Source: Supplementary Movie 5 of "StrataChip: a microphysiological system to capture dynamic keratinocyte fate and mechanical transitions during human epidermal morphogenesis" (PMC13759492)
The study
The authors grow human epidermal keratinocytes (Ker-CT line) on a collagen gel containing human dermal fibroblasts in a microfluidic device, expose them to an air-liquid interface so that they form layers, and examine cell fate, architecture and live cell behaviour.

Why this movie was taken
It is part of the live 3D imaging of early layering, in tissue described as 2 days in culture (post-ALI). No perturbation is applied. F-actin was labelled with the live probe Spy555-FastAct and imaged by spinning disk confocal (z-step 1 µm, one stack every 5 min for one hour). The frames show not raw fluorescence but an Imaris 3D surface reconstruction of a cropped block of cells, seen from the bottom, the side of the underlying matrix. Colours distinguish segmented cells and do not report a signal; the red cell with the white outline is the cell being followed. The white frame is the bounding box. Printed clock 0 to 60 min; scale bar 10 µm.

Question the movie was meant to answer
How does the outlined cell behave over the hour, relative to its neighbours and to the matrix side of the tissue?

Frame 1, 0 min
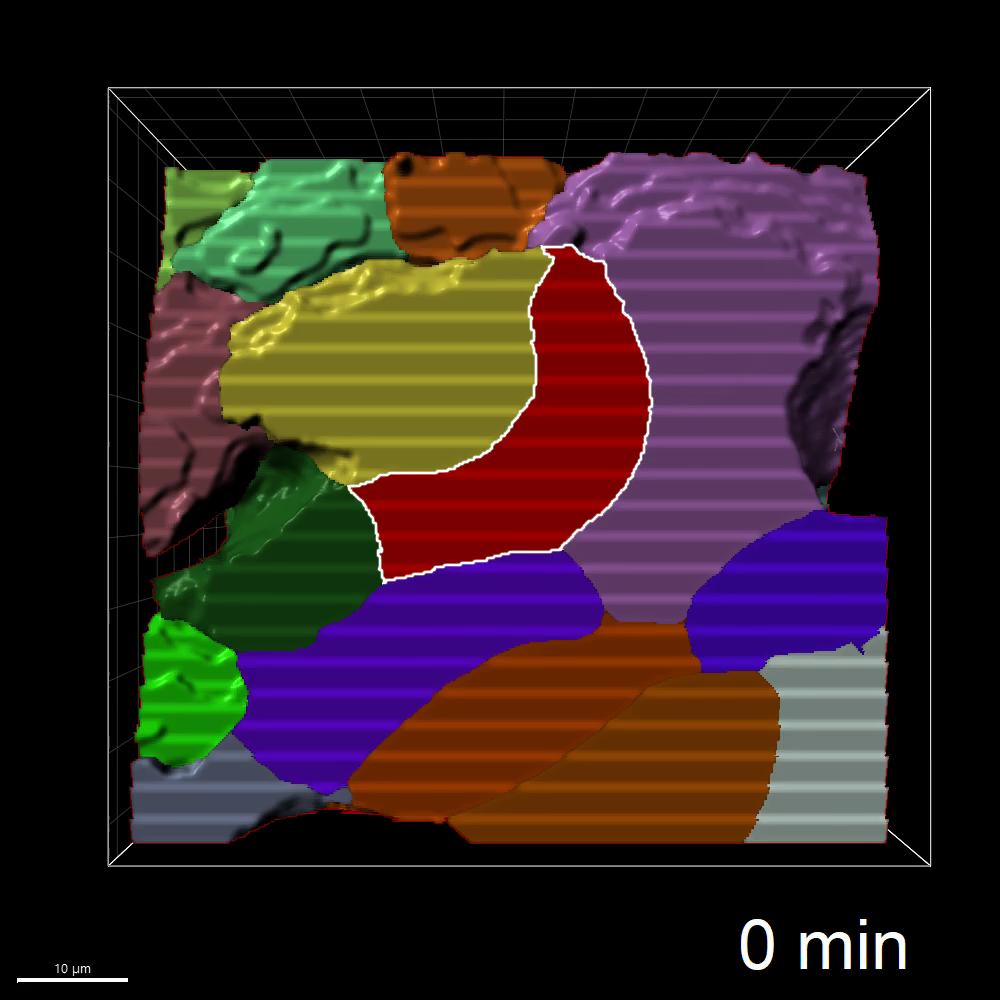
This is human epidermis at an early stage of layering: Ker-CT keratinocytes on a collagen gel containing dermal fibroblasts, two days after air exposure. In epidermis generally, basal keratinocytes hold the matrix through integrins and hold each other through cadherin junctions and desmosomes, both coupled to the cytoskeleton. Layers form when cells leave the base, by weakening matrix adhesion and narrowing their footprint until neighbours close beneath them, or when divisions place daughters above. The F-actin label outlines cell borders, from which these bodies were segmented; it does not report fate here. Over the hour, the question is whether the followed cell keeps, shifts or loses its place at the matrix side.

At the start, the cell has a broad lower face, roughly 10 µm wide, nearly 40 µm along its curve and about 360 µm² in area. It bends around one rounded neighbour, lies against a much larger one on its convex side and upper end, and meets two more at its lower end and along its lower border. This curved shape probably reflects crowding and unequal tension between neighbours, though active spreading could also produce it. Footprints vary widely, so the sheet is not regularly packed. The flat faces fit the cut floor of the block, so they are probably sections through the cells just above the matrix, and attachment is inferred. One frame cannot show whether the cell is leaving.

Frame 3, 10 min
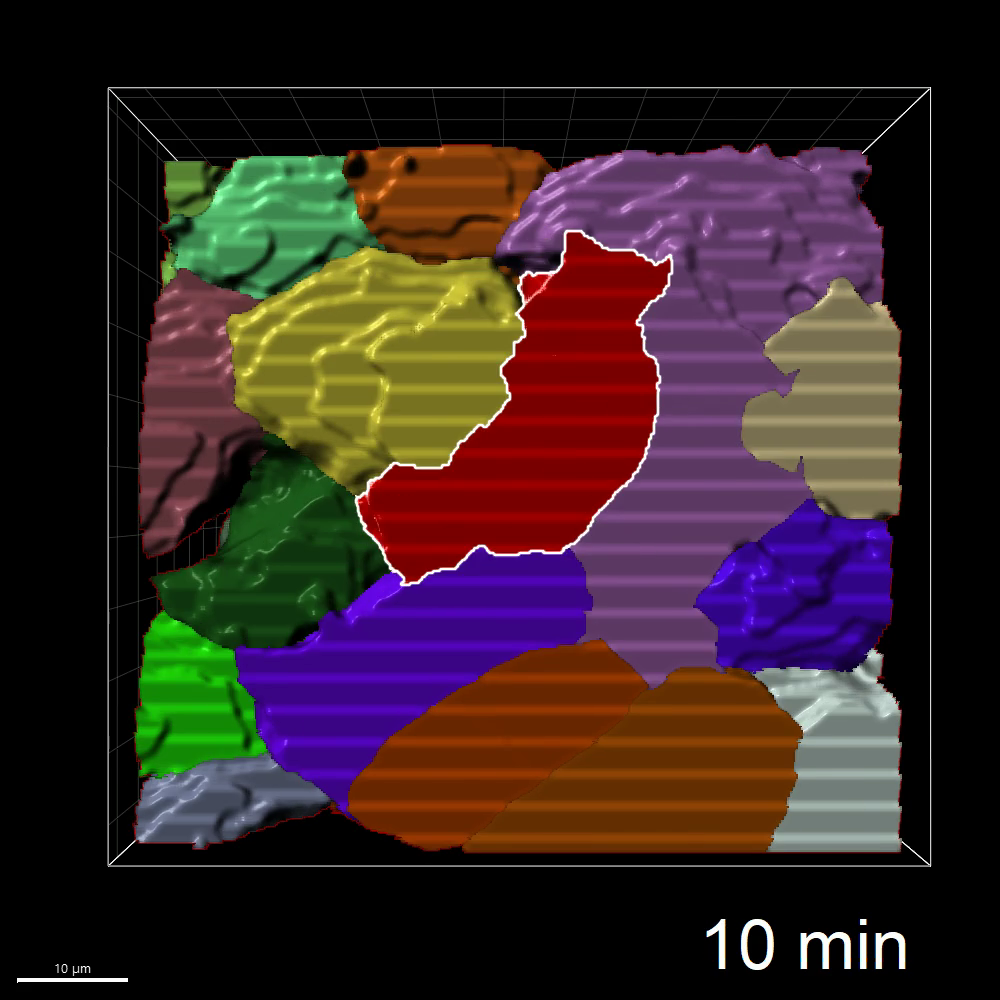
The followed cell keeps its place at the matrix side, and its visible face grows by about a fifth, but this need not be spreading. The free upper end is broader by 5 min, and by 10 min the middle has gone from about 10 to 13 µm, mainly on the side of the neighbour in its concave bend. That neighbour's flat face gives way to a contoured underside, as does much of the adjoining cell at the other end.

A cross-section of the same event shows the whole tissue, upper surface included, rising about 2 µm in the stack over these 10 min. The block's floor therefore probably meets the followed cell nearer its true base, where its foot may be wider, while the true undersides of neighbours come into view. Actin-driven protrusion or relaxed tension at the shared border could add to the gain but cannot be separated from this shift. What the frames do exclude is the obvious narrowing expected of a cell already well into leaving.

Contacts are also changing nearby: the large convex-side neighbour reaches between two cells that previously touched. This too may partly be a deeper view of a contact already present. The cell appearing abruptly beyond it may be a segmentation change.

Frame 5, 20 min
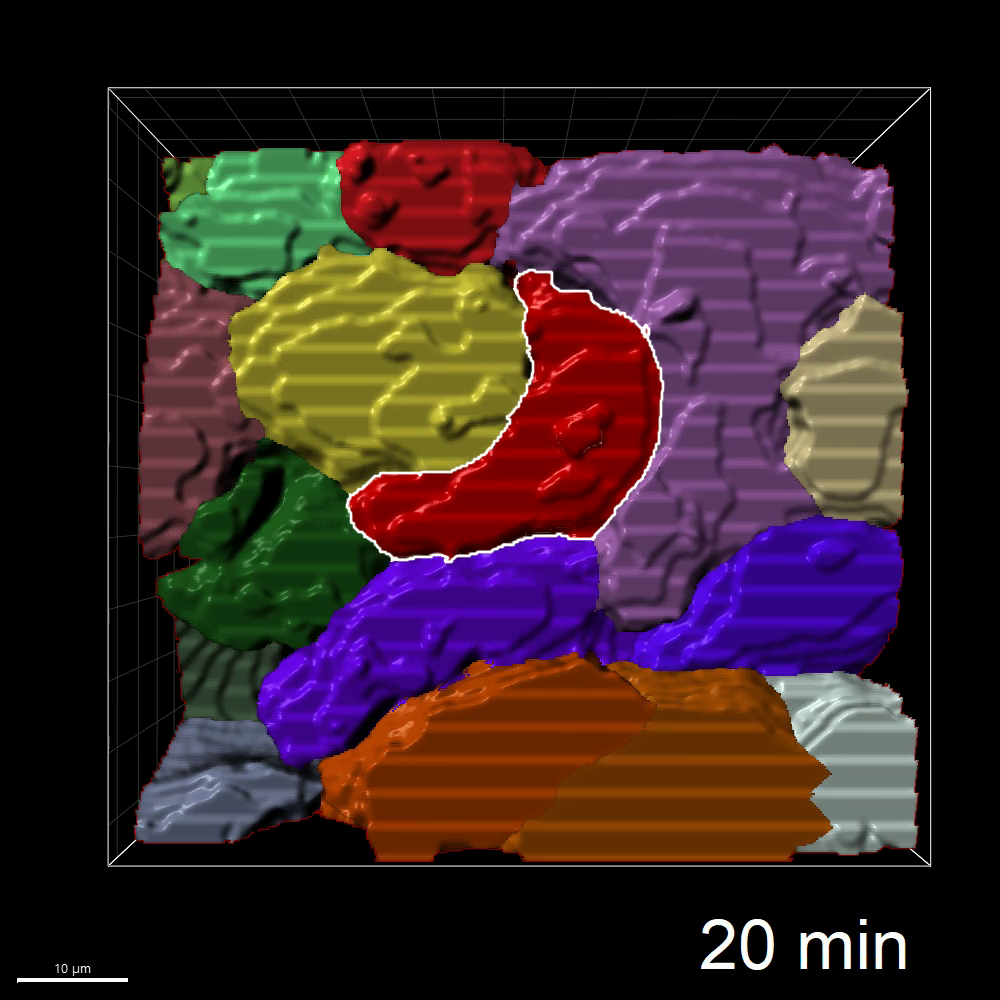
The followed cell now shows its true underside: the flat face is replaced by a contoured, smooth crescent of about 350 µm², close to its area at the start. At 15 min its convex side reaches about 9 µm beneath the large neighbour to touch the next cell, and by 20 min this straight-edged extension is gone. Keratinocytes can send basal protrusions under neighbours, and retraction would need actomyosin contraction. A reach seen in only one frame is more likely a mis-segmentation of weak basal borders; a cross-section of the event shows no such foot, though its plane may miss it.

The cell's two ends lose their flat faces first, then its middle. The large convex-side neighbour and the cell along its lower border follow, while two cells farther away stay largely flat. The cross-section shows the upper surface and matrix border rising together, so this sweep is probably the whole tissue shifting off the block's floor, by focal drift or collective lifting with some tilt. It does not single this cell out as delaminating, and the fall from the 10 min footprint is not by itself a contraction. The large neighbour also loses its reach at the far end, letting the cells on either side of it meet. The followed cell remains broad and exposed from below, with no neighbours closing beneath it.

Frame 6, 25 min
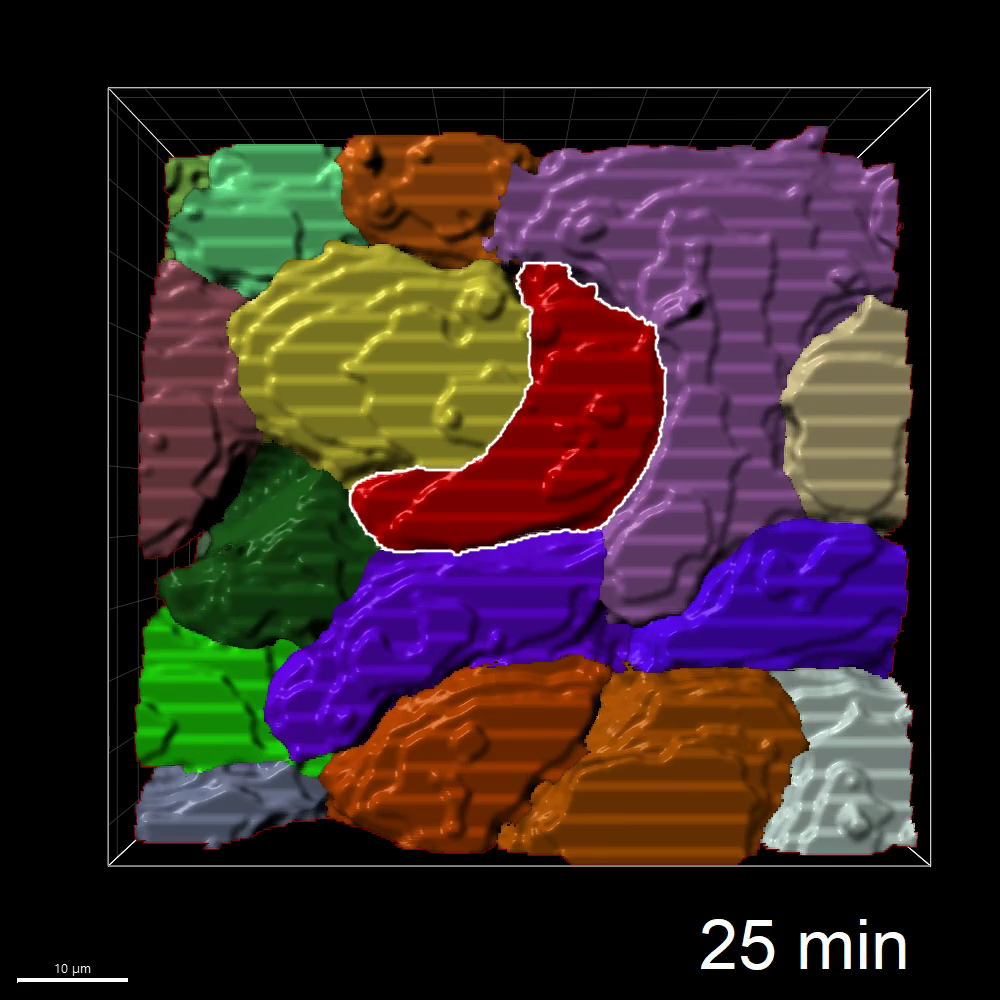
The followed cell is holding its place: its crescent, its middle width of about 13 µm, its area and its main contacts barely change. Only its narrow upper end broadens slightly, too little to call spreading. Its cortical tension and junctional pull are probably near balance, and still no neighbour closes beneath it.

The change is at the block's edge, where the two cells that had stayed flat now lose much of their flat faces. The one nearer the followed cell becomes contoured throughout, while the other keeps a flat patch. Loss of flatness has thus reached nearly every cell without footprints shrinking, which strengthens a tissue-wide shift, by lifting, tilt or focal drift, over individual detachment.

Near the opposite edge, the broad cell seen there until 15 min returns after one frame in which a recessed body stood in its place. Its return with the same segment identity makes the 20 min gap a segmentation lapse, not a cell leaving the base or descending to it.

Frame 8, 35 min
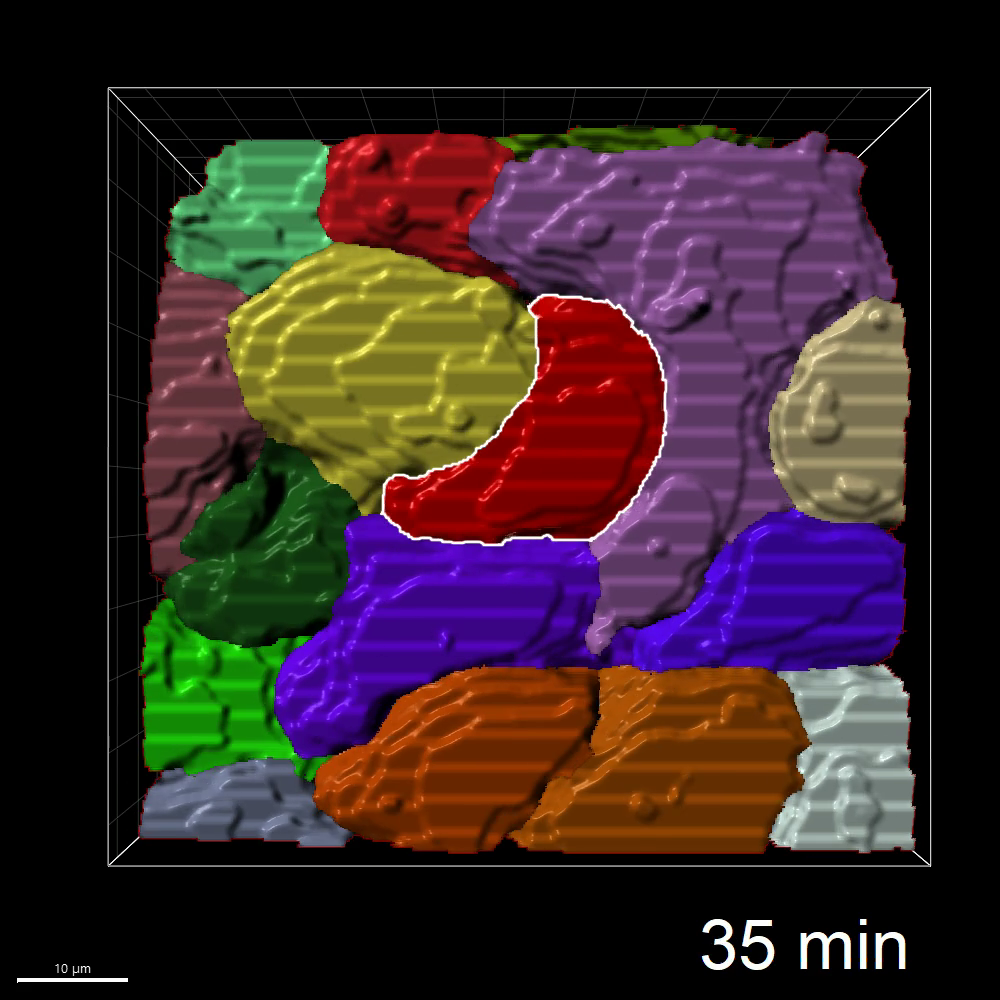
The followed cell is now giving up ground at the matrix side by shortening along its crescent. Both ends pull back about 3 µm, slowly until 30 min and faster by 35 min, while the convex border and broad middle stay nearly in place. Actomyosin tension drawing in the tips could do this, as could pushing by neighbours.

Neighbours fill the space without leaving a gap. At the lower end, the cell in the concave bend and the cell along the lower border extend until they meet, separating the followed cell from its former neighbour at that tip. This resembles a T1 neighbour exchange. Because these two cells gain ground as it loses some, uniform focal drift is a poorer explanation than before.

This is the first sustained footprint loss compatible with early delamination, but the cell remains widely exposed. The large neighbour's wedge also returns, so that contact fluctuates.

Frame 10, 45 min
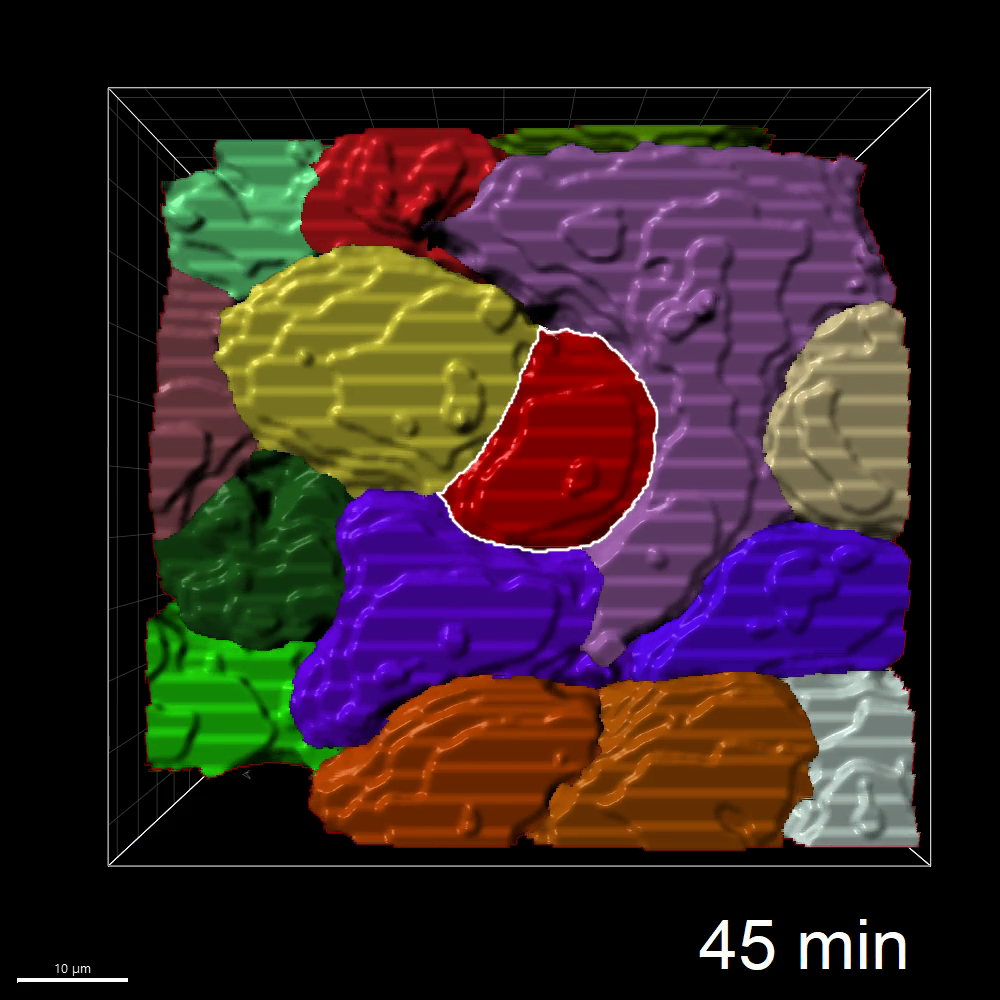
The followed cell keeps losing ground at the matrix side, now rounding up as it shortens. Its lower tip withdraws about 5 µm, mostly by 40 min, and its upper end about 3 µm, turning the crescent into a compact D. The footprint falls by roughly a fifth over 10 min, though the middle stays about 13-14 µm wide. Losing both tips while the concave side straightens suggests cortical actomyosin contraction, perhaps with weakening matrix adhesion, but squeezing by neighbours could look similar.

The cell along its lower border and the one in its former bend lengthen their shared contact into the vacated space, so the neighbour exchange persists. Neighbours thus take over the ground left by the lower tip. At the upper end they do so less completely: by 45 min a small dark recess lies beyond the withdrawn tip, where the large neighbour's underside slopes away. It could be a real hollow or a thin foot that was not segmented. The directed loss strengthens the case for early delamination; upward movement is not visible from below.

The ribbed extension reaching the followed cell only at 40 min is probably a segmentation error. A corner cell's disappearance at 45 min, leaving a void, is likelier lost segmentation than extrusion.

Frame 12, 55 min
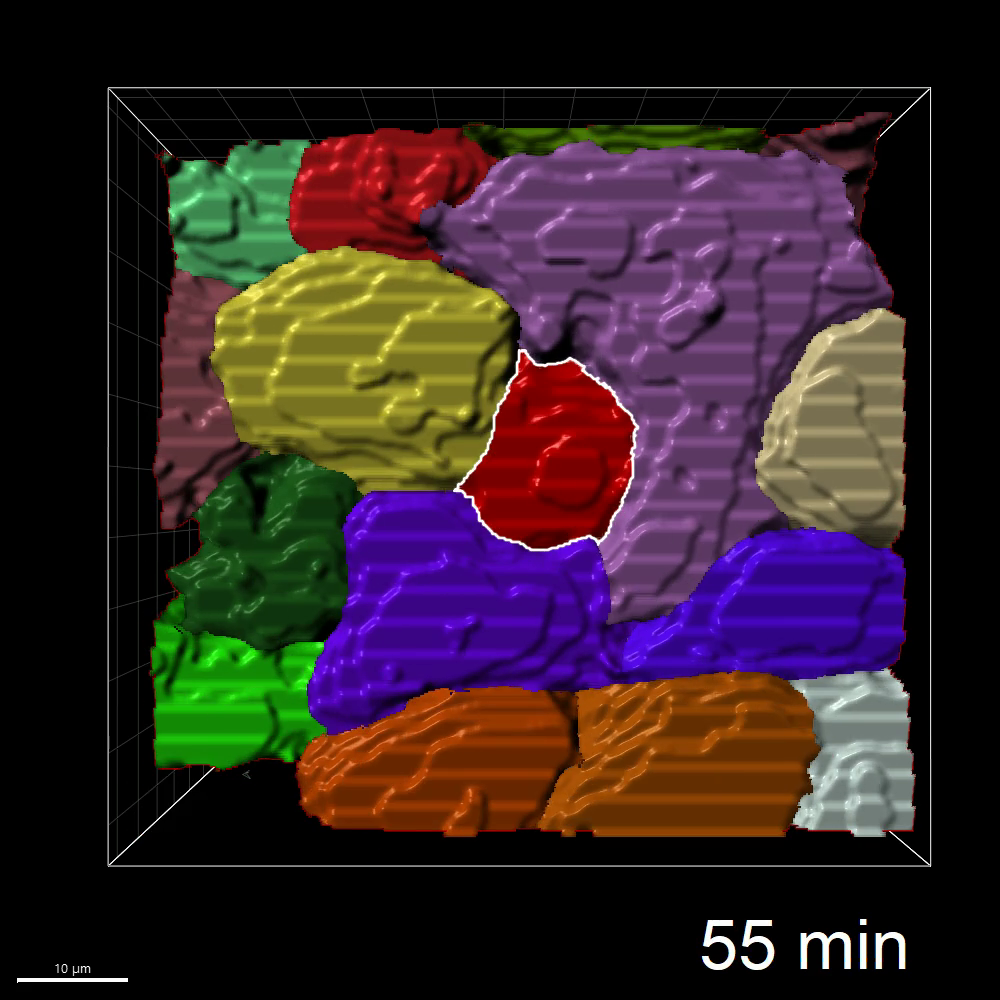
The followed cell keeps giving up its place at the matrix side, and the loss now spreads from its tips to its convex flank. Its footprint shrinks by about a quarter, to about 16 by 18 µm. The flank moves in 2-3 µm and the lower tip about 2 µm, while the upper end withdraws about 2 µm, mostly after 50 min. The large neighbour follows along the flank, and the cell along the lower border takes the ground left by the lower tip; the rest of the lower border barely moves. The border with the cell in its former bend shifts by only about 1 µm, so the cell is shrinking rather than sliding.

The dark recess beyond the upper end persists and opens along the upper part of the former bend, so neighbours do not fill every side at this level. Either the cell's withdrawal outpaces them there or a thin basal foot is missing from the segmentation.

The smooth D becomes a small polygon with pointed corners where three cells meet. Tension concentrated at these junctions, or neighbours pushing between them, could produce this. Sustained narrowing strengthens early delamination, but the cell is still exposed below and its height is hidden. The large neighbour's wedge withdraws again, so that contact remains changeable.

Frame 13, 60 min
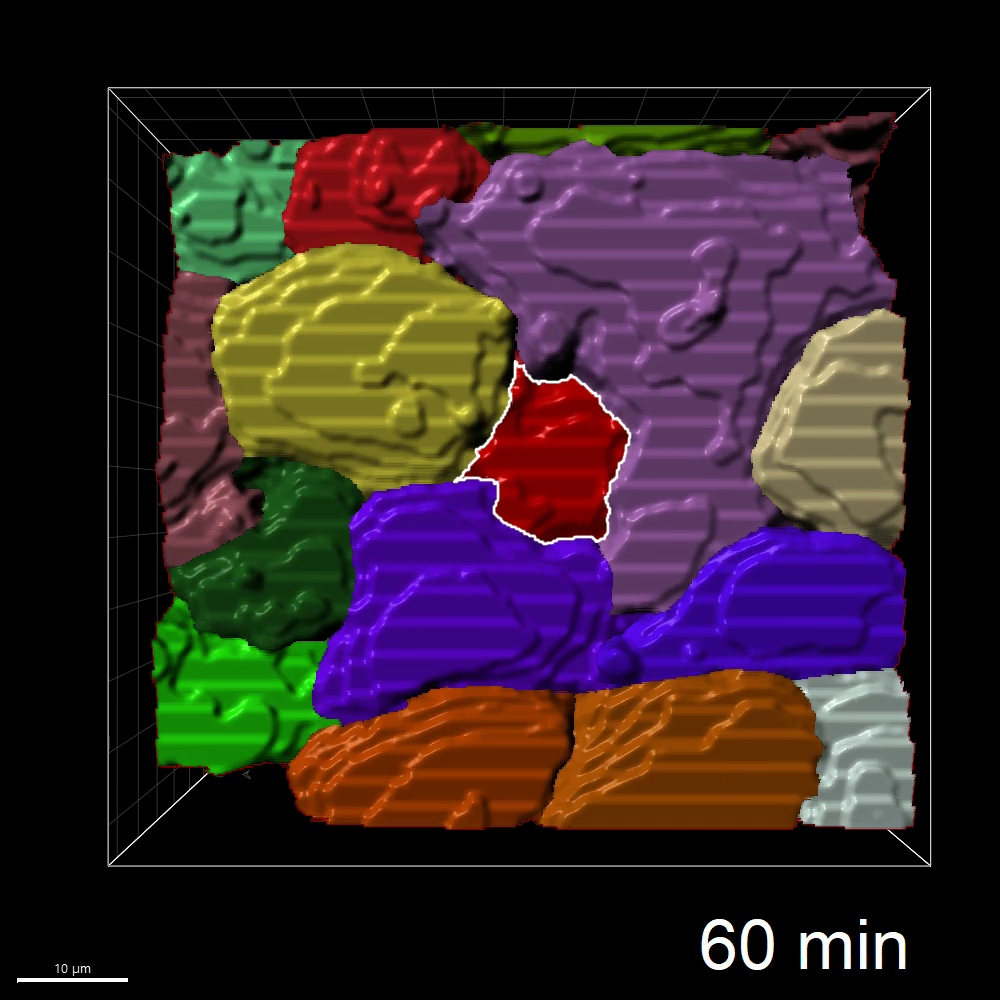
The followed cell ends the hour still narrowing its matrix-side face, and faster: its footprint drops by nearly a quarter in 5 min, to about 150 µm², a little under half of what it had at 35 min. The main loss is now on the lower side, where the cell along its lower border pushes in by up to 3 µm and leaves a thin point between itself and the cell in the former bend. The upper end withdraws 1-2 µm and the flank about 1 µm, with the large neighbour following along the flank. The dark recess beyond the upper end remains, so that side is not closed at this level.

Loss on several sides while the border with the cell in the former bend barely moves fits contraction plus neighbour encroachment, rather than sliding. Delamination under way is the best reading, but from below no neighbours have closed beneath the cell, so exit is incomplete in this view. Rounding before division could look similar, and without height or a DNA label these frames alone cannot exclude it.

The edge cell's sudden gain over its neighbour is probably re-segmentation.

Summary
Human epidermis layers when basal keratinocytes leave the matrix side, or divide upward, while neighbours keep the sheet closed. In other work, losing hemidesmosomal integrin β4 raises delamination [PMC13120672], and desmoglein 1 promotes it by remodelling cortical actin and lowering tension at adherens junctions [PMC5849617]. Here, the followed keratinocyte began as a broad crescent nearly 40 µm long, bent around one neighbour. Its face looked wider at 10 min and was a smoother crescent by 20-25 min. A companion cross-section of the same event shows the whole tissue rising about 1 µm every 5 min in the stack, its base at first clipped. These early changes, and the undersides that became contoured across the block, are therefore probably a tissue-wide shift or focal drift rather than one cell's behaviour.

From 25-35 min the cell withdrew its tips and lost a neighbour at the lower end. It compacted into a D by 45 min, then into a small polygon by 60 min, its footprint falling from about 320 µm² at 35 min to 150 µm². Neighbours took over most of the vacated area, but a dark recess stayed beyond its upper end from 45 min. Contraction of the foot together with neighbour encroachment is the likely mechanism, but neither force was measured.

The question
The movie answers the question largely, with help from companion views. The followed cell persists for about 25 min, then gives up basal area to its neighbours until the end. The frames at 35, 45 and 60 min show this best. The loss is specific to this cell, because the large convex-side neighbour and the cell along its lower border advance as it shrinks, which uniform drift would not produce.

Delamination is the best reading, and the authors' title for the movie says the same. In the companion cross-section the cell spans the tissue at the start, with a nucleus-sized void already about 18 µm above the matrix. That height hardly changes while the foot narrows and strong F-actin gathers at it by 35-45 min. Seen from above, the cell's upper face meanwhile about doubles, so the cell appears to leave by withdrawing its foot and rounding up, not by lifting its nucleus. The void stays round throughout, which argues against division. By 50-60 min a low profile lies beneath the body in that section, whereas from below the cell is still exposed at 60 min. The section may cut a vacated side, or the segmentation may include that profile, so complete exit is not established.

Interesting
1. The followed cell goes from four clear neighbours at 0 min to three at 60 min, through one exchange at its lower tip at about 35 min. This coincides with the start of sustained footprint loss and may be part of leaving. I am fairly confident of the count, less of its meaning. Longer imaging of many cells with junction labels would show whether exchange precedes exit.

2. The cell's border with the neighbour in its former bend moves only about 1 µm late on, while the convex side, and finally the lower side, move inward. Tension or adhesion may differ between borders, or some neighbours may push actively. The bright F-actin at the foot could be a contracting cortex in this cell or protrusions of its neighbours. Confidence is moderate. Myosin imaging, laser cuts of individual borders and mosaic Rac or myosin inhibition could distinguish these.

3. The large neighbour's wedge toward the cells below it is broad at 10-15 min, absent at 20-25 min, thin at 30-50 min and absent at 55-60 min. It could be a basal protrusion probing for space. Confidence is low, because weak basal borders could be mis-segmented and the early broad form was seen at the block's cut floor. Mosaic membrane labelling, faster imaging and checking raw slices would test this.

